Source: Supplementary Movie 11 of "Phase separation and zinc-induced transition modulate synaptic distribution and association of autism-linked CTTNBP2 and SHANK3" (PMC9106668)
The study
The authors examine how the neuron-specific protein CTTNBP2 is organised in solution, in cell lines and in cultured neurons, and test the effects of zinc and of autism-linked mutations.

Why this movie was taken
It is the untreated wild-type recording in a set comparing wild-type protein with the D570Y mutant, with and without zinc. A COS1 cell, which has no CTTNBP2 of its own, expresses wild-type CTTNBP2 fused to GFP (green, showing where the protein is). The authors call the bright GFP bodies condensates. The method is fluorescence recovery after photobleaching: a few scans, a brief 488 nm laser pulse on a chosen spot, then further scans at low laser power. Single panel, single focal plane, cells at 37 °C. The methods give 15 scans before the pulse and 385 after, 0.86 s apart; the file has 200 frames, so its frame interval is uncertain. No clock is printed. Scale bar 10 µm. The list of movies calls this wild type, though the main text cites Movies 11 to 13 together for D570Y.

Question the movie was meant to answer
What happens to the GFP signal of a condensate after it is bleached, and over what time?

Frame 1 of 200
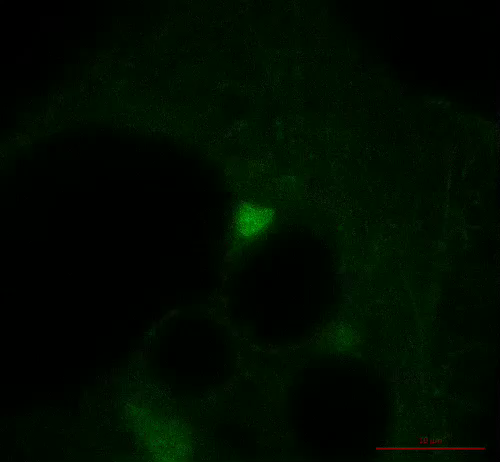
The COS1 cell holds wild-type CTTNBP2-GFP in two pools, a dim one spread through the cytoplasm and a concentrated one in condensates. In neurons CTTNBP2 normally works at dendritic spines, where it binds cortactin and controls the synaptic level of SHANK proteins. It has a coiled-coil region that lets it self-associate and is otherwise predicted to be disordered (PMC7654188), and such multivalent contacts can gather a protein into a dense phase without a membrane. COS1 cells make none of their own, so the assembly seen here comes from the expressed protein, perhaps with help from host partners.

The brightest condensate, about 3 to 4 µm across, is still unbleached and glows throughout. It is wedge-shaped and sits where a very large GFP-free compartment meets a smaller round one. The round ones are probably vacuoles. The large one is more than 20 µm across and as dark as the medium outside the cell, so it could be a swollen vacuole or even a gap in the cell as well as the nucleus; nothing labels it. The angular outline could mean that the condensate is moulded by its neighbours or that it is too stiff to round up; one frame cannot separate these. Dimmer accumulations lie elsewhere between the dark compartments, possibly partly out of focus.

The laser pulse will destroy GFP fluorescence without removing the protein. Signal can then return chiefly if unbleached molecules move in from the cytoplasm or from an unbleached part of the condensate, so its speed and extent will report how mobile CTTNBP2 is.

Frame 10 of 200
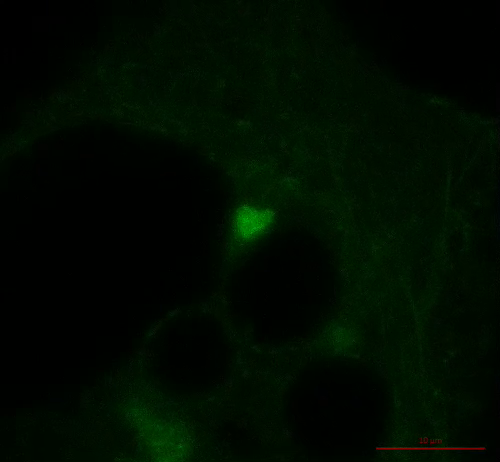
The condensate is holding steady and has not yet been bleached: CTTNBP2-GFP stays bright throughout it, and it keeps its place and its wedge-like form, with only a slight softening of outline that is too small to call flow or relaxation. Low-power scanning has not visibly dimmed it, so this is a usable baseline. Steady brightness does not mean the molecules are still, because balanced exchange with the cytoplasm would look the same; only the bleach can reveal it.

The dilute pool is not purely diffuse. Faint strands run through the cytoplasm away from the condensate, clearer now partly because the image is less noisy. In other work CTTNBP2 binds microtubules as well as cortactin, so some protein probably lies along the cytoskeleton, though no filament marker confirms this. Bound protein would be less freely available to refill a bleached condensate.

If the file simply kept every second scan, the pulse should have come by about frame 8; its absence here argues against that timing.

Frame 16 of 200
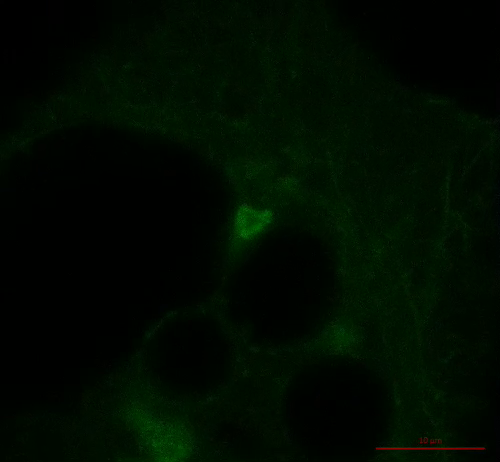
The laser pulse has now hit the condensate, splitting its CTTNBP2-GFP into a bleached core and a still-fluorescent shell. The core dims abruptly between frames 15 and 16, while the outline and position hold, as expected if the protein remains in place and only its GFP is destroyed. Fifteen frames before the pulse match the 15 stated scans, so early frames are probably 0.86 s apart.

The shell still stands out from the core in this first scan, so CTTNBP2 has not fully mixed across about a micrometre. Freely diffusing protein would probably have done so, which suggests that self-association or other binding slows it. The shell is also dimmer than before, through stray bleaching or some exchange during the pulse, and the core keeps some signal, so bleaching was incomplete or out-of-focus light contributes.

Refilling can now come from the shell, by internal mixing, or from the cytoplasm, which shows no obvious loss. If the shell fades as the core brightens, internal mixing is the likelier source.

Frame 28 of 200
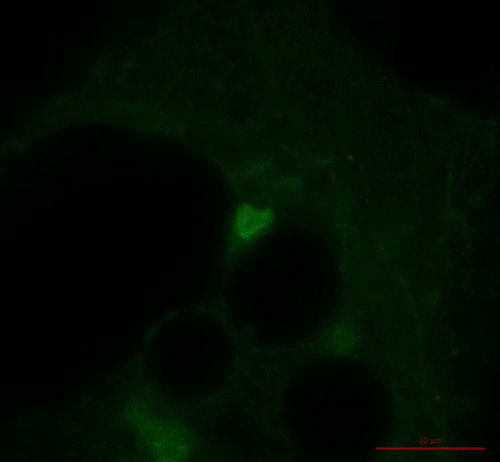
The condensate is refilling its bleached core with fluorescent CTTNBP2, so at least part of the protein is mobile. The core brightens steadily and to the eye now almost matches the shell, about 10 s after the pulse if frames are still 0.86 s apart. It has nevertheless regained only about a fifth to a quarter of the brightness it lost. Crossing roughly a micrometre in that time implies diffusion of the order of 0.1 µm²/s or less, far slower than is typical for a free cytosolic protein. CTTNBP2 molecules are probably repeatedly binding and releasing one another.

The shell does not fade to pay for this. It brightens slightly too, and the whole body climbs from about 61% to 72% of its starting signal, so mixing between shell and core in this plane cannot be the only source. Unbleached CTTNBP2 probably also enters from the cytoplasm or from less bleached parts of the body above and below the focal plane. Some GFP may have recovered from a reversible dark state, which in other FRAP work acts within seconds (PMC4169462).

The condensate keeps its notched, angular outline while its molecules exchange, so that shape does not mean a frozen interior; neighbouring compartments may mould it.

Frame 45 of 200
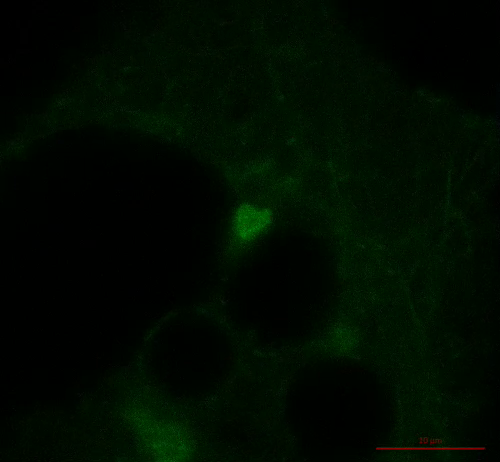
The condensate has moved from fast refilling to a slower phase that has not stopped. By about 25 s after the pulse, if frames are 0.86 s apart, the former bleached core is hard to tell from the shell by eye, apart from a slightly brighter patch near the lower tip. The core has still gained since about 10 s, from somewhat over a fifth to about 30% of the brightness it lost, whereas the body as a whole rose until about 15 s and then held level.

A core that rises while the whole body stays level fits internal mixing, which evens out the signal without adding any. The earlier rise of the whole body fits arrival of fluorescent CTTNBP2 from outside the imaged part, or GFP leaving a dark state. The core remains well below its starting brightness, so an even look is not full recovery, and a limit set by immobile or slowly exchanging protein is possible.

The notched outline persists with little rounding, so molecules rearrange without the body visibly relaxing. Faint cytoplasmic strands also stay in place, consistent with a bound pool along the cytoskeleton.

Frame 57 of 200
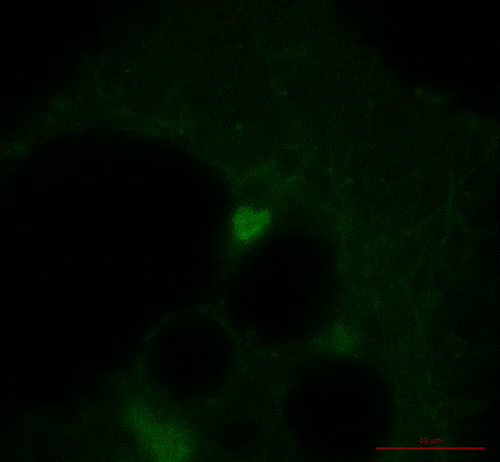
The condensate shows no clear further gain in CTTNBP2-GFP by about 35 s after the pulse, if frames are 0.86 s apart, so net refilling is now too slow to see over 10 s. Individual molecules may still be exchanging, because swapping fluorescent for fluorescent, or bleached for bleached, leaves the signal unchanged. A slow gain could also be offset by slight bleaching from the scans.

The lower tip and the edge facing the small round compartment stay a little brighter than the middle. This could be a remnant of the shell that has not fully mixed, or simply a thicker or denser part of the body; the persistence of the pattern does not decide between them.

The upper margin has flattened slightly and the notch looks somewhat more open, giving a heart-like outline. The body therefore seems slightly deformable, probably pushed by its neighbours or tilted through the focal plane, but it is still not rounding up like a freely relaxing droplet.

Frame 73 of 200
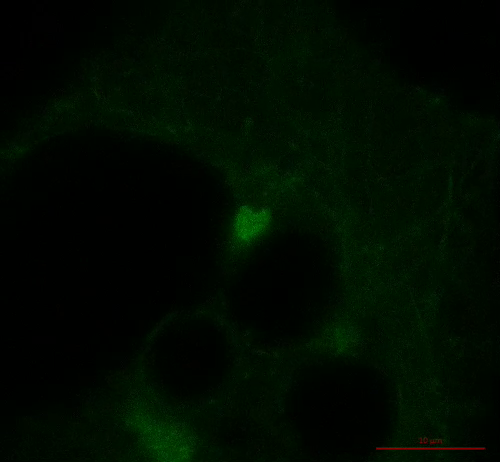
The condensate is being gently reshaped while its CTTNBP2-GFP continues to even out, about 50 s after the pulse if frames are 0.86 s apart. The core creeps up, from about 31% to 36% of its lost brightness, while the body as a whole does not gain and its outer zone dims slightly. This is what internal mixing would produce, although the change of shape could also move signal away from the edge. The middle now nearly matches the edge facing the small round compartment, so the brighter rim noted earlier was more likely leftover shell than a lasting thicker region; only the lower tip may still be slightly brighter.

The notch has deepened, making the upper margin distinctly two-lobed, and the side facing the large dark compartment has drawn in slightly. Surface tension alone would fill a notch, so something probably presses on or holds the body: neighbouring compartments, cytoskeleton, or an internal network too viscous to relax. A slight tilt or focus change could contribute, since the haze below the tip also spreads. Molecular exchange within seconds therefore coexists with a whole-body shape that does not round up.

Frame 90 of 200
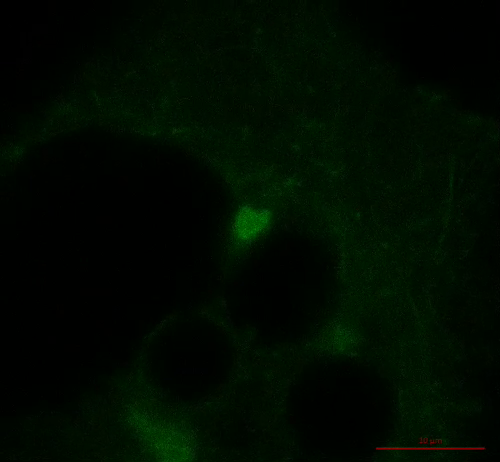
The condensate holds its level: by about 64 s after the pulse, if frames are 0.86 s apart, CTTNBP2-GFP is nearly even throughout and shows no gain over this interval beyond scan-to-scan flicker. The core has regained a little over a third of its lost brightness. The rest must be replaced too slowly to see here, since the cytoplasm and the other accumulations show that scanning itself bleaches little.

The body is still changing shape slowly. The broad notch has partly filled, leaving a shallower, narrower cleft nearer the smaller lobe, so the deepening noted earlier was not a steady trend. Partial filling fits a viscous material giving way to surface tension, but the rest of the outline stays angular, so shifting pressure from neighbouring compartments is as likely.

In the cytoplasm beyond the notch, a diffuse patch present since the start of the movie sharpens into a compact spot without moving toward the condensate, and faint patches near the large compartment's edge grow clearer. CTTNBP2 assemblies there may be rearranging, but a slight focus change could produce both this and some of the notch change.

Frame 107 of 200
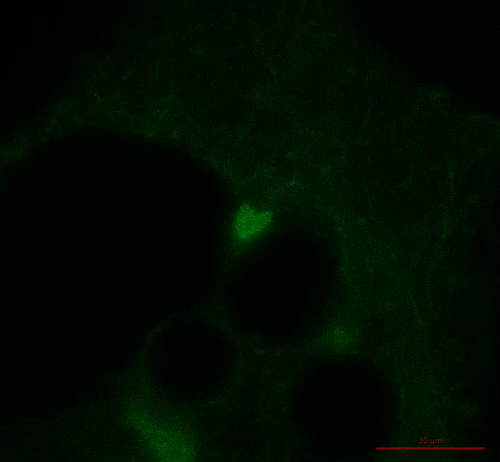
The condensate is being pulled or squeezed into a more angular shape while the last slow part of its recovery fades out, about 79 s after the pulse if frames are 0.86 s apart. The interior remains even. The core now stands at about 40% of its lost brightness, barely above its level at frame 90. Since about 25 s, however, it has climbed by roughly a tenth of the loss with no gain in the body as a whole. The recovery therefore has a second, slower phase over tens of seconds after the quick first one, probably mixing of CTTNBP2 within the body.

From about frame 99 the two upper lobes sharpen into corners, one along the edge of the large dark compartment and one over the small round one, and the cleft between them opens again by frame 107. This weakens the frame 90 suggestion that the notch was filling under surface tension, which would blunt such points. The corners probably form where the body adheres to neighbouring membranes or cytoskeleton, or is pressed between them, although a small focus change could exaggerate them. Molecules that mix within seconds can still form a body whose outline is set from outside.

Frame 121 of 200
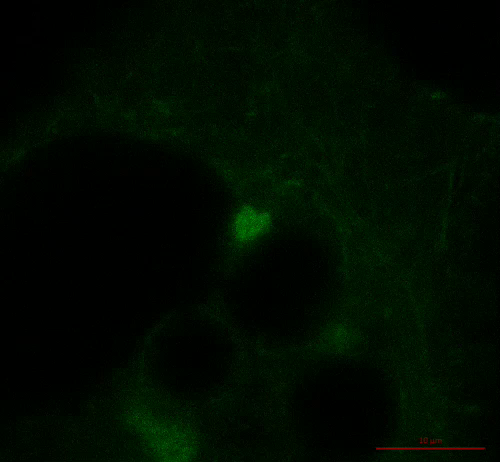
The condensate is relaxing its sharp corners while its CTTNBP2-GFP stays on the plateau, about 90 s after the pulse if frames are 0.86 s apart. Its interior is even and shows no gain beyond scan-to-scan flicker, so net refilling remains undetectable.

Between frames 107 and 121 the corner over the small round compartment blunts, the upper lobe rounds and the lower tip broadens, giving a heart-like outline again, but the cleft remains. The corners were therefore temporary, which weakens my frame 107 idea of firm attachment there. The body probably yields to changing forces from its neighbours and partly relaxes when they ease, with surface tension perhaps helping; a small focus change could also soften the edges.

In the cytoplasm beyond the cleft, a small CTTNBP2 spot spreads into a short streak without approaching the condensate. It may be protein along a filament or membrane, or a small assembly changing shape or focus. No fusion is visible, so the condensate is not visibly growing by absorbing such assemblies.

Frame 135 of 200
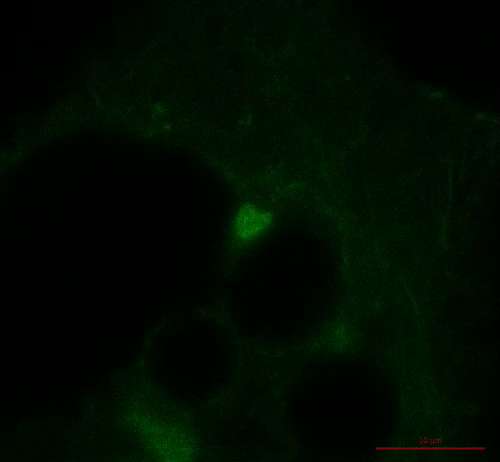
The condensate stays on its plateau about 102 s after the pulse, if frames are 0.86 s apart: CTTNBP2-GFP is even throughout, with no gain beyond scan-to-scan flicker. The core has levelled off at about 40% of the brightness it lost. Neighbouring pools have barely dimmed, so neither an emptied cytoplasm nor scan bleaching explains the shortfall well. The remaining bleached CTTNBP2 is probably held in longer-lived contacts, either exchanging over minutes or effectively immobile.

The body changes modestly. The cleft persists through most of the interval and is shallower by frame 135, the lobe over the small round compartment becomes slightly pointed again, and the lower tip draws up a little. The outline is now somewhat more compact than at frame 107, which fits partial relaxation, but earlier back-and-forth changes mean shifting forces from neighbours or slight focus drift could also explain it.

The short streak beyond the cleft stays in place for about 12 s while growing fainter and more diffuse. It is probably bound to a filament or membrane, and it does not join the condensate.

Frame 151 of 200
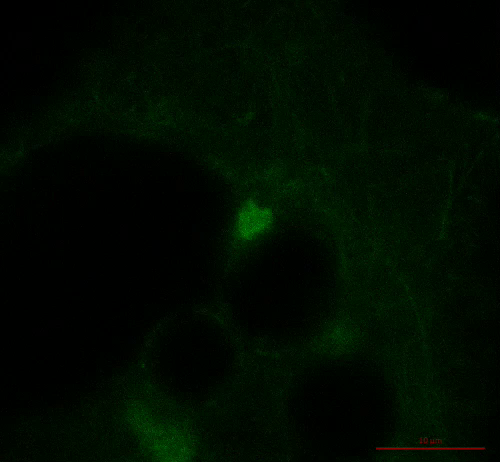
The condensate core remains on its plateau about 116 s after the pulse, if frames are 0.86 s apart, and CTTNBP2-GFP stays even inside it. The body as a whole looks slightly larger and brighter over this interval while shifting by a few tenths of a micrometre. The gain lies at the edge rather than in the core, so a small rise or tilt through the focal plane is likelier than a new wave of import.

The cleft becomes shallower through frame 148. The outline then looks jagged at frame 151, with a deeper cleft, a narrower upper lobe and a shallow dent facing the small round compartment. Cytoplasmic strands and compartment edges change in the same step, so an image refresh probably explains much of this. What survives this caution is that the condensate does not become round, although its molecules mix within seconds.

The streak beyond the cleft holds its place to frame 148 and looks patchier at 151, which the same refresh could produce. Neither it nor a small assembly farther into the cytoplasm joins the condensate.

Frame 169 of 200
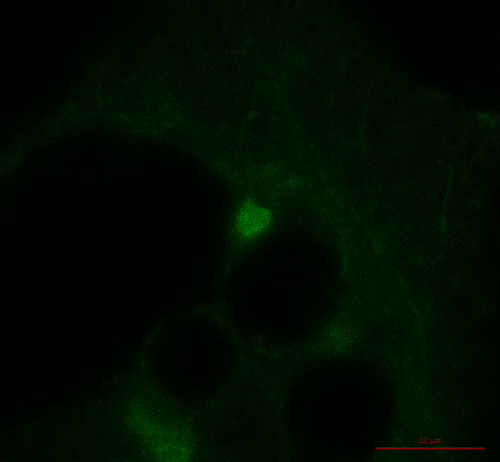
The condensate core holds its plateau about 132 s after the pulse, if frames are 0.86 s apart. CTTNBP2-GFP stays even inside it and the core neither rises nor falls beyond scan-to-scan flicker. The slight gain at the edge of the body persists as the cleft fills, so it follows the changing outline or focus rather than a new recovery phase.

The jagged outline of frame 151 is already smoother by frame 154, which supports an image refresh rather than a real shape change. After that the cleft becomes gradually shallower, leaving a blunt, shield-like body by frame 169. The outline is now more compact than at any time since the bleach, apart from a brief similar stage near frame 148. Surface tension or easing pressure from neighbours could cause this, but the cleft has shallowed and reopened before, and the angular outline remains.

The streak beyond the cleft shows as a short arc from frame 154 and stays in place to frame 169. This persistence fits CTTNBP2 bound to a filament or membrane, a pool that does not visibly feed the condensate.

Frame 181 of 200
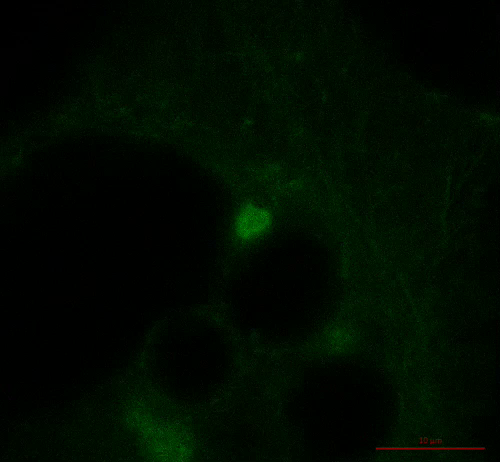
The condensate core keeps its plateau to about 142 s after the pulse, if frames are 0.86 s apart: CTTNBP2-GFP stays even inside it, with no rise or fall beyond scan-to-scan flicker. Whatever exchange continues with the cytoplasm is not visibly changing the core's fluorescence.

The body holds its blunt, shield-like outline through frame 179, with only a shallow cleft. The sharper cleft at frame 181 arrives together with new grain throughout the cytoplasm, exactly 30 frames after the similar step at 151, so it is an image refresh rather than a contraction of the body.

The arc beyond the cleft takes a more patch-like form by about frame 177 but keeps its brightness and place, and a second assembly farther out also stays put. Neither gives clear evidence of gaining or losing CTTNBP2, and neither moves toward the condensate, so there is still no sign of fusion.

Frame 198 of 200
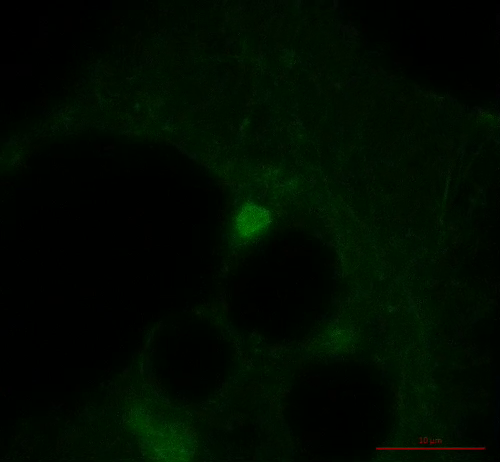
The condensate ends the movie on its plateau, about 157 s after the pulse if frames are 0.86 s apart, with CTTNBP2-GFP even throughout and the core level within scan-to-scan flicker. The core stands at about 72% of its starting brightness, having regained about 40% of what the pulse removed. The cytoplasm and other accumulations kept nearly all their signal, so most of the shortfall is probably CTTNBP2 that exchanges slowly or not at all. On this timing the file covers less than half of the 385 stated post-pulse scans, so slower exchange could lie beyond it.

The cleft of frame 181 shallows within a few frames and is nearly gone by frame 198, leaving a nearly straight upper edge between blunt corners. The notch has become shallower, with interruptions, since frame 107, and the body is now the most compact it has been since the bleach. It therefore yields, through surface tension or easing pressure from neighbours, yet stays angular: probably a viscous, confined condensate whose molecules exchange faster than its outline relaxes.

The assembly farther out in the cytoplasm persists, brightens a little and lengthens from a spot into a short streak by frames 195 to 198. It may lie along a filament, or be tilting through focus, and it never joins the condensate.

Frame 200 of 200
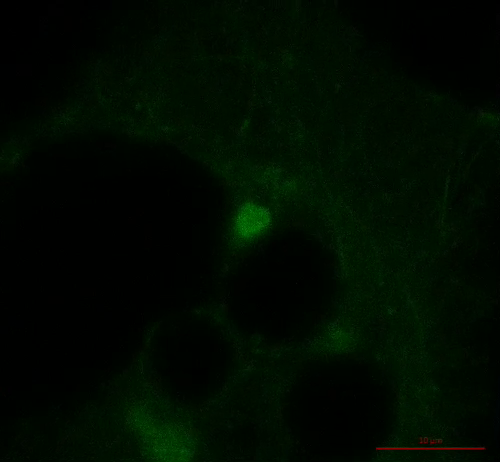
The condensate did not change measurably over these last two frames, and it ends the recording on its plateau, about 159 s after the pulse if frames are 0.86 s apart. CTTNBP2-GFP stays even inside it. The slight dent in the upper edge and the blunter corner over the small round compartment lie within the noise between neighbouring scans.

For the question asked, the bleached core regained signal in two phases. About half of the eventual gain came within roughly 10 s, and the rest more slowly until about 60 to 90 s. Recovery was incomplete: the core levelled off at about 72% of its starting brightness, some 40% of what it lost. Part of the wild-type CTTNBP2 is therefore mobile, probably held by contacts that keep breaking and re-forming, while a large share did not exchange within the movie. The whole body gained signal in the first 15 s, so shell-to-core mixing in this plane was not the only source, but the movie cannot say how much came from the cytoplasm, from other depths or from GFP leaving a dark state. The nearby streaks stay in place, with no fusion seen.

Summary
Wild-type CTTNBP2-GFP in this COS1 cell is split between a dim cytoplasmic pool, partly along faint strands, and condensates. The brightest, 3 to 4 µm across, is wedged between GFP-free compartments: a round one, probably a vacuole, and a very large one that may be a vacuole or the nucleus. Its signal was steady until the pulse between frames 15 and 16, which cut the core to about half and left a brighter shell. Times after the pulse assume 0.86 s per frame. The core nearly matched the shell by eye at about 10 s (frame 28), but kept gaining slowly until about 60 to 90 s (frames 85 to 120), then held level to about 159 s (frame 200). It ended at about 72% of its starting brightness, having regained some 40% of the loss. Part of the protein is therefore mobile and a large part did not exchange in this time. The contacts, known from other work to include coiled-coil self-association (PMC7654188), probably break and re-form over a range of times. The outline shifted between notched and blunter forms. From frame 107 its cleft became shallower, with interruptions, and was nearly gone by the end, without the body becoming round. Some sharper steps were image refreshes, every 30 frames. No fusion was seen.

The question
Answered for this condensate, apart from the source. The bleached core recovers quickly but incompletely: frames 15 to 16 show the loss, 16 to 28 the fast return (half of the eventual gain within about 10 s), 28 to about 100 the slow phase, and about 100 to 200 the plateau. The whole body also gained in the first 15 s, from about 61% to 74% of its starting signal, so mixing of shell and core in this plane is not enough. Import from the cytoplasm, protein from other depths and reversible GFP dark states could all contribute. The later rise of the core, with no gain by the body, fits internal mixing. The cytoplasm and another accumulation barely dimmed, so scan bleaching does not explain the shortfall; slow or immobile protein probably does, though half the stated post-pulse scans are missing. The timing is supported by the 15 frames before the pulse and by another wild-type recording (Movie 14), which has all 400 scans with the pulse at the same frame. The wild-type identity rests on the movie list. One condensate cannot establish a typical rate or a mutant difference.

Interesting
1. The condensate exchanges molecules within seconds yet keeps an angular outline for minutes, and only late becomes more compact. It may be a viscous or networked body shaped by its neighbours; many wild-type condensates in Movies 8 and 14 are round or oval, which favours local confinement here. I am fairly sure of the mismatch, unsure of the cause. Fusion timing, micropipette aspiration, or three-dimensional imaging with membrane and actin markers would test it.

2. The bright condensate and the dimmer accumulations sit in gaps between GFP-free compartments (frames 1 and 200). CTTNBP2 may wet their membranes, or these may simply be the spaces available. The location is clear, preference is a guess. Nuclear and vacuole markers, a free-fluorophore volume control, and counts in cells without vacuoles would separate these.

3. Faint strands and small streaks stay in place without visibly joining the condensate; one patch beyond the cleft keeps its position from before the bleach to the end. They could be CTTNBP2 bound to microtubules or actin, competing with condensation. I am moderately sure they are structures, since similar strands appear in Movies 8 and 12, but unsure what they are. Tubulin and actin labels, depolymerising drugs, and bleaching a strand alone would show their identity and exchange rate.

